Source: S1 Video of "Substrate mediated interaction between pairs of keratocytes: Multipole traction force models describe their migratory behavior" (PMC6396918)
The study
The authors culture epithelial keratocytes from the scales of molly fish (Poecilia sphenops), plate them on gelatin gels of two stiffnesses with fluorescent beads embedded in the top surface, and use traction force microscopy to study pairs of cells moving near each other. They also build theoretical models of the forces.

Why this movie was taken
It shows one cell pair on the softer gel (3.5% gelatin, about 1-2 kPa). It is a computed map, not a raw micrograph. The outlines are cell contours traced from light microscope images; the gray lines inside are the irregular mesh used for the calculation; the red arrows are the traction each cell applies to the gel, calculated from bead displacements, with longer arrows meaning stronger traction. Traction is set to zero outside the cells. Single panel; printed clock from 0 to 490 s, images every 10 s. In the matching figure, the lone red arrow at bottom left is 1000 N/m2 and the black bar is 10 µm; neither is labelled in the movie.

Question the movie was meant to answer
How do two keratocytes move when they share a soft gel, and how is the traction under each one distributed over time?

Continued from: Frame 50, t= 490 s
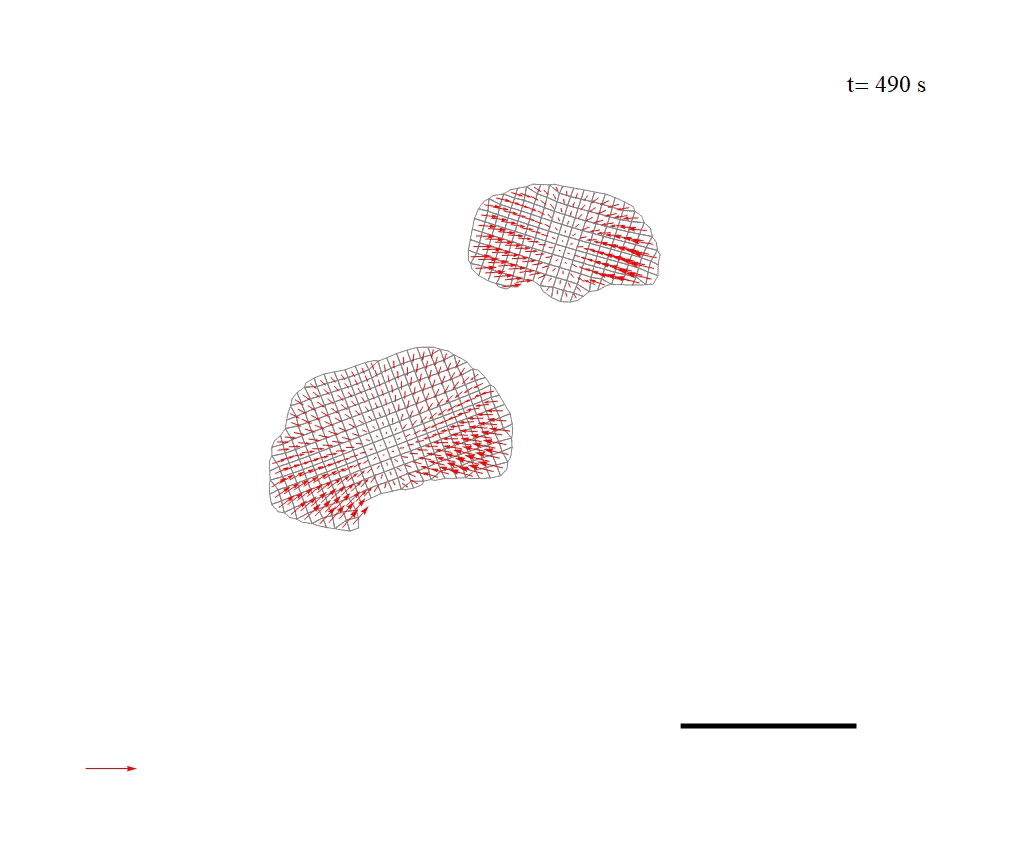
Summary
Two fish keratocytes crawl across one soft gel, each probably pushing its front forward by actin assembly while myosin contraction pulls on adhesions at the wings and rear. Throughout, each cell chiefly pinches its own gel inward from two wings, with weak traction at the front and almost none centrally. From 0 to 260 s the cells converge on crossing courses, and the gap falls from about 15 to 1 µm if the bar is 10 µm. From 260 to 390 s both turn by advancing one wing faster than the other; the right cell passes in front and the left ends up behind it on a similar course. They come closest, about 0.5 µm, at 350-370 s, without visible outline contact. They separate to about 4 µm by 450 s, then stay about 3-4.5 µm apart to 490 s on diverging courses. Tails repeatedly load and retract, sometimes with a fall in traction (170-180, 370-380 s), consistent with adhesion release, though traction rises at 390 s (left) and 440 s (right).

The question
The movie answers this partly. It shows clearly that the cells approach, pass closely, turn onto similar courses and partly separate (0, 260, 390 and 490 s). It also shows the traction pattern: two inward-pulling wings in each cell, varying between broad and rear-concentrated pulls over tens of seconds, with the pulling axis rotating as each cell turns. It does not show that the cells sense each other through the gel. Their traction often rises and falls in the same 10 s image (20, 120, 280, 370, 470 s), with no detectable lag. The link between their changes (correlation about 0.7) is present at 9-16 µm as well as near contact, and a similar link appears in another pair of the study more than 5 µm apart. Shared error in imaging or calculation is therefore likelier than coupling, though not proven. There is only one pair, with no lone-cell control or stiff-gel comparison here.

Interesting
1. Both cells turn, in opposite senses, and briefly share a heading: between the first 140 s and 320-390 s the left's course turns by roughly 95° and the right's by about 50°. They then diverge by about 40-60° (390-490 s). Gel strain could guide them, but chance turning or brief contact of thin, untraced lamellipodia could too; models of actin-myosin contraction make a single keratocyte turn by itself [PMC5705165]. Confidence is high for the turns, low for the cause. Compare turn statistics for lone cells and for pairs at different distances and stiffnesses, with membrane imaging.

2. Wings that lag appear to act as pivots (left cell 390-450 s, right cell 390-470 s). Unequal adhesion release could steer the cell. Confidence is moderate. Image labelled adhesions and myosin alongside traction, and locally inhibit contraction on one side.

3. The left cell's traced area fluctuates between about 70 and 93 µm² for most of the movie and reaches 99 µm² only at the end, when its front advances while its far tail holds (470-490 s); the right cell's area grows by only about a tenth. Protrusion and retraction may be out of step in the left cell, or its outline may be traced unevenly. Confidence is low to moderate. Measure area and cell height with a membrane label, and test whether traction follows protrusion or tail release.

